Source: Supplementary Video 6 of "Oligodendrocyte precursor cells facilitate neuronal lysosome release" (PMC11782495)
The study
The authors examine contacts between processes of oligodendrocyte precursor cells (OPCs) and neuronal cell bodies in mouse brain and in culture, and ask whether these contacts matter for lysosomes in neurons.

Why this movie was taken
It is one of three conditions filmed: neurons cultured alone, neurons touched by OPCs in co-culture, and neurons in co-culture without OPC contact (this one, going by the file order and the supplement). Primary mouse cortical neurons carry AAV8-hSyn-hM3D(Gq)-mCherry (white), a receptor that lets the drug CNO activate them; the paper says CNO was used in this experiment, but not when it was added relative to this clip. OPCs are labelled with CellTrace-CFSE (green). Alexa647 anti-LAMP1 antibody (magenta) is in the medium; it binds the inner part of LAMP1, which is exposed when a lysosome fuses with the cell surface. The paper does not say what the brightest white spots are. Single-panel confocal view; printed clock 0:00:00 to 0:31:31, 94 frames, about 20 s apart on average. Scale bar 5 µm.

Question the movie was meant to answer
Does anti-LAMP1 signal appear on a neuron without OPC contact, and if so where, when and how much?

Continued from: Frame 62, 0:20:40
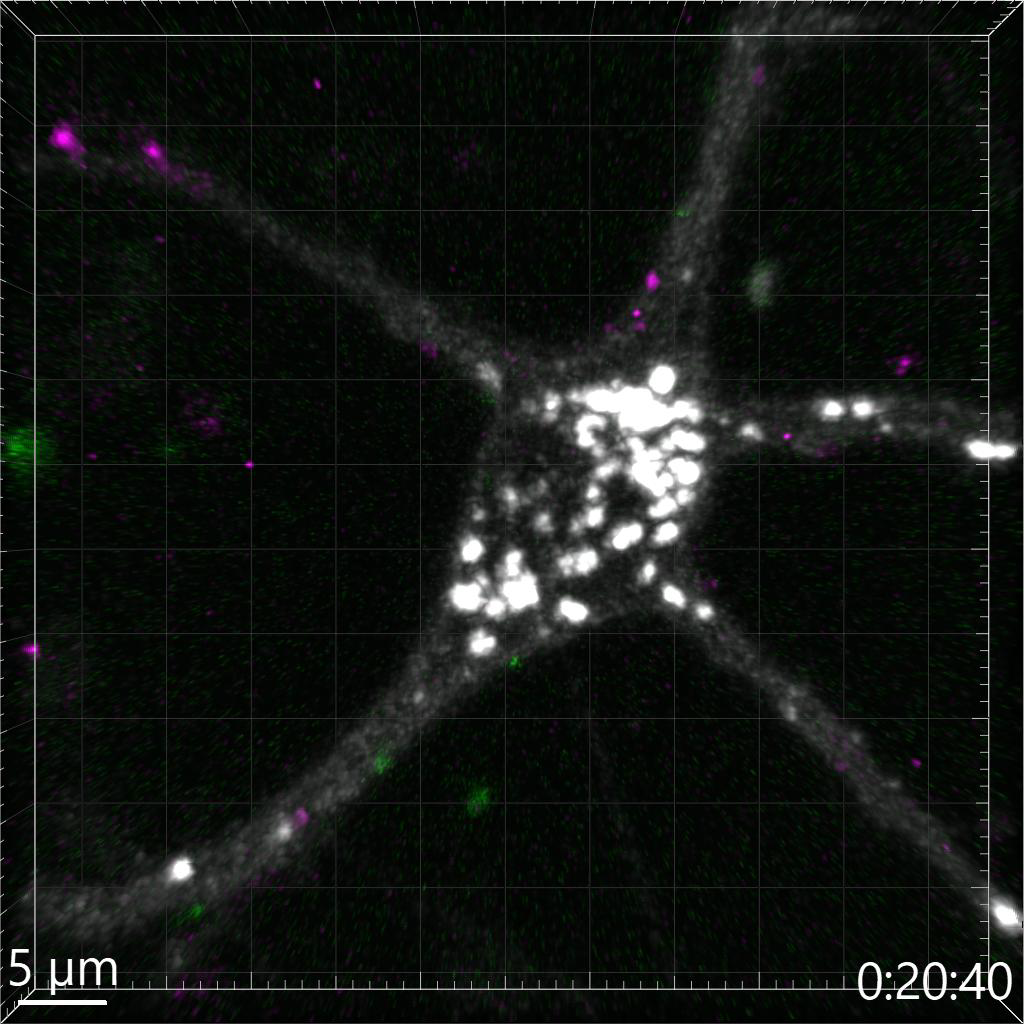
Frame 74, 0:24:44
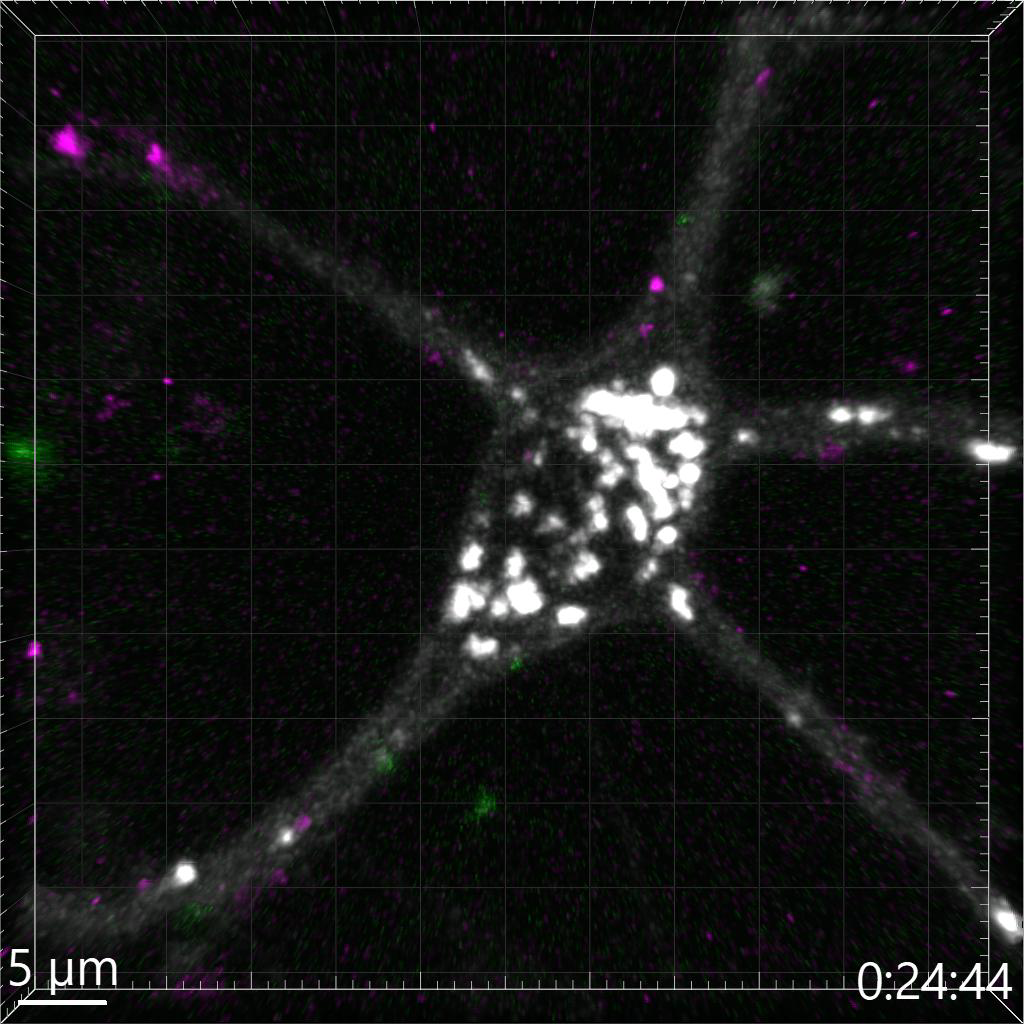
The neuron's anti-LAMP1 sites brighten a second time, but so does everything around it. From about 0:22:00 the haze over the whole field climbs, roughly threefold by 0:24:44. The outer distal patch, both basal spots and the spot on the thickest process gain with it, and so do spots lying off the cell. The outer patch had been flat for more than ten minutes before this. A synchronous, field-wide gain points to more antibody or stronger far-red detection rather than a burst of lysosome fusion on this neuron, although some added exposure could be hidden within it. Faint diffuse signal along several processes is also more evident, but the similar haze off the cell makes it weak evidence.

In the receptor-filled pair at the mouth of one process, the outer member draws back toward the soma, touches its partner by 0:21:21, and the two look like one short, compact body by about 0:23:23, by docking, overlap or fusion with each other. No bright LAMP1 spot appears there, so loss by exocytosis is unlikely. At the mouth of the patch-bearing process, an elongated compartment instead brightens and advances about a micron outward, still far from the patches. Such opposite moves fit bidirectional motor transport. No OPC process has arrived.

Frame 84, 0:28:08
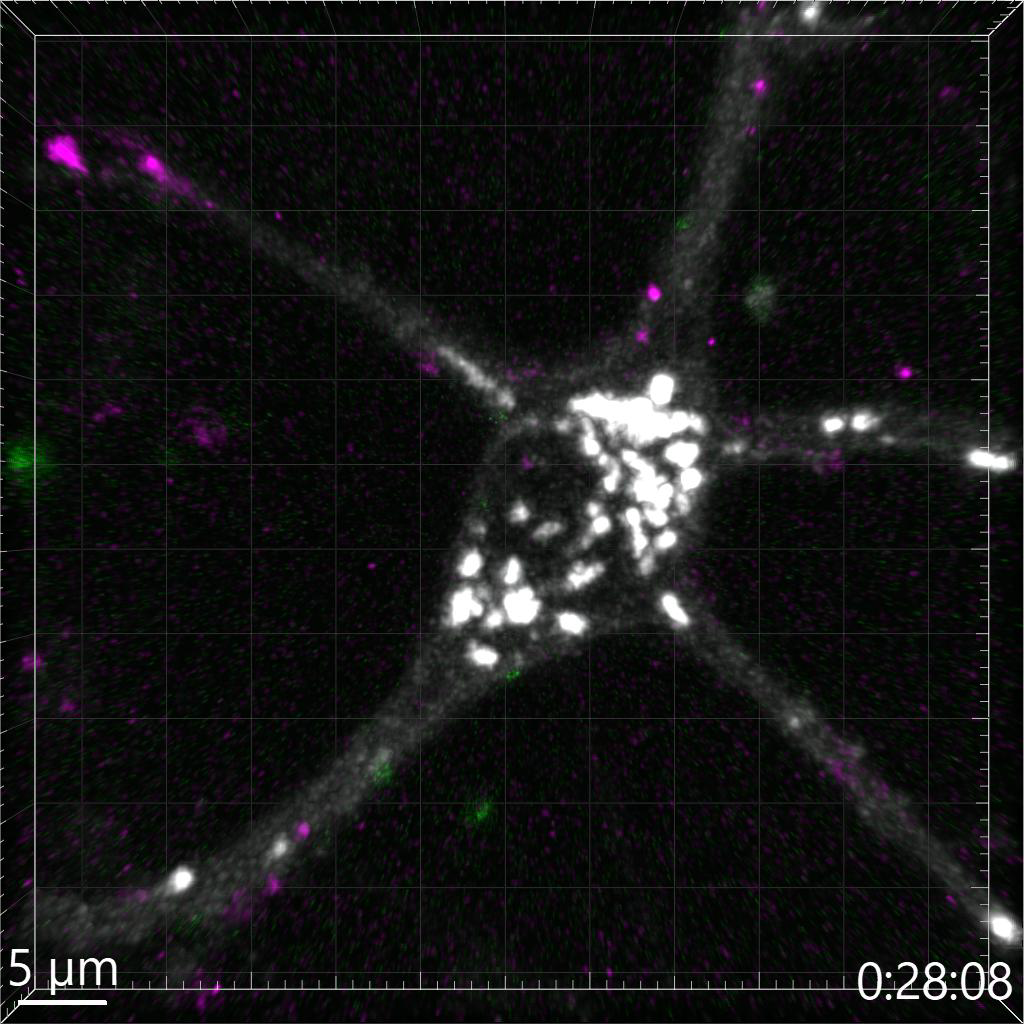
The neuron's anti-LAMP1 sites keep brightening until about 0:27:00 as the field-wide haze rises further, then level off. The distal patches, the basal spots and the off-cell spots gain together, so this still reads as more antibody or stronger detection rather than a burst of lysosome fusion. The faint speck that recurs at one place over the soma also strengthens, most at 0:27:27, but varies from frame to frame. It may be a small exposure site, yet its gain follows the haze.

The clearest movement is among the receptor-filled compartments at the mouth of the patch-bearing process. The elongated compartment there stays compact until about 0:26:26, is drawn out with a streak toward the soma cluster at 0:27:07, and by 0:28:08 is a thin, dimmer line about 5 µm long running into the process. It could be an endolysosome stretched into a tubule by motors, or several small compartments strung along the same microtubules; movement during the scan could add to the length. No new anti-LAMP1 spot forms along the line, and the signal flanking the process base was there before, so the dimming looks like spreading, not exocytosis. No OPC process has arrived.

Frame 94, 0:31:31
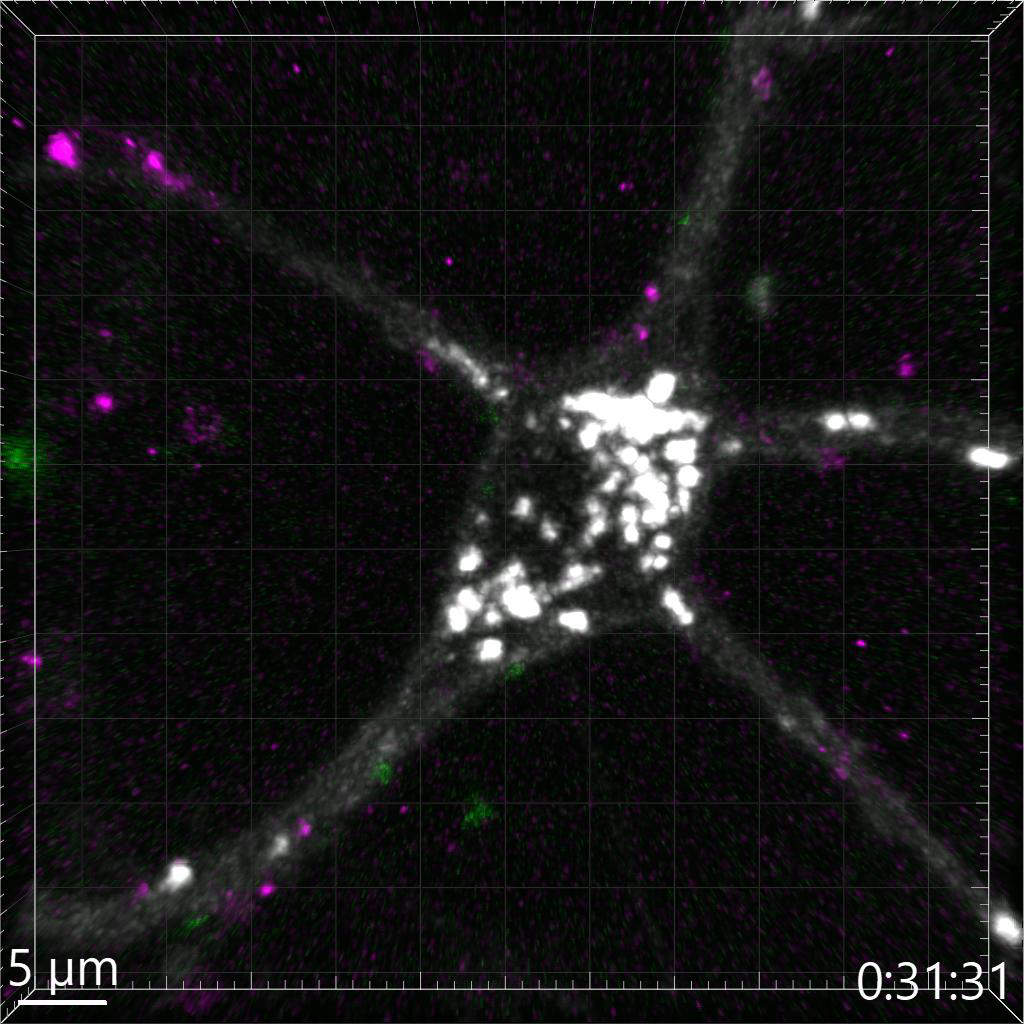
The neuron ends the clip without a burst of lysosome fusion that stands out from the rising antibody background. The distal patches stay level, the weak basal spot and the spot on the thickest process gain a little more, and the stronger basal spot dims during the last minute after peaking near 0:30:00, perhaps by fluctuation, antibody loss or a slight focus change. The soma shows only a faint speck that comes and goes. The haze still creeps up, and a lasting off-cell spot about 20 µm from the soma brightens too, so gradual gain alone cannot prove exocytosis.

At the mouth of the patch-bearing process, the thin line gathers into a bright bead with a short tail by 0:28:49, shifts between beaded and compact forms, then draws out again by 0:31:31. This favours several small compartments bunching and spreading along shared microtubules, though a tubule that retracts and re-extends is possible. It also supports reading the earlier dimming as spreading.

No OPC process ever arrives. Over 31 minutes, exposure without contact is at most sparse and local here; whether contact increases it requires the companion movies, compared at similar antibody levels.

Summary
Lysosomes degrade cargo in the neuron, but one that fuses with the plasma membrane exposes the inner domain of LAMP1, which antibody in the medium can then bind and mark. For six minutes this neuron shows no lasting label, but the medium shows almost no antibody signal either. From about 0:06:06 an anti-LAMP1 haze rises across the field, and from 0:06:46 two patches build up on one process, more than 20 µm from the soma. The outer is flat from about 0:10:30; the inner creeps up. From about 0:08:28 a smaller spot persists at the base of another process, and weaker spots collect on others, including the thickest. Between about 0:22:00 and 0:27:00 the haze rises several-fold again, and the sites gain about 1.5 to 2 times. Off-cell spots follow both steps. This fits sparse surface LAMP1 made visible by arriving antibody; local fusion is possible but is not timed by this signal.

The receptor-filled compartments, probably endolysosomes, jostle in the soma throughout. At the mouth of the patch-bearing process, small ones appear from about 0:15:55 and form a line by 0:28:08, which bunches and spreads again by 0:31:31. None is seen to vanish with a LAMP1 flash.

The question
Partly answered. Anti-LAMP1 signal does appear on or beside this neuron without visible OPC contact, mainly on its processes, with one faint recurring speck on the soma. It is absent until about 0:06:46, reaches most of its first level by about 0:10:30, holds, then rises again from about 0:22:00 to 0:27:00. The amount is a few spots, with no burst.

When it appears does not show when lysosomes fused, because the haze and off-cell spots rise at the same times. Some signal may be nonspecific or belong to unlabelled neurites, and strong mCherry over the soma may hide weak label there. The companion clips differ in antibody haze: nearly none until about 0:15 in neurons alone, and highest at the start, then fading, with OPC contact. One neuron, unknown CNO timing and these unequal backgrounds mean the clip cannot show whether contact increases release.

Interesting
1. The strongest anti-LAMP1 patches lie where no bright receptor-filled compartment is seen, while the soma, packed with them, shows almost no label. Distal processes may favour fusion, as dendritic lysosomes of hippocampal neurons can fuse when action potentials raise calcium (PMC5222721); or the patches may lie on an unlabelled neurite, the outer one being just outside the mCherry outline. Low confidence; a pH-sensitive LAMP1 reporter with an isotype-control antibody would test it.

2. Receptor-filled compartments at the mouth of the patch-bearing process repeatedly line up and bunch. They may share a microtubule track, or form one tubule that extends and retracts. The rearrangement is clear but its cause is not; fast imaging with LysoTracker and a membrane marker, with and without nocodazole, would separate these.

3. CFSE-labelled specks stay on or beside the neuron from 0:00:00 to 0:31:31, and a larger labelled body sits at the field edge from about 0:06:46 without advancing. The specks could be OPC debris, released vesicles, or bits of very thin OPC processes, which would weaken the no-contact label. Low confidence; a membrane-targeted OPC reporter or electron microscopy of the same cell would tell.

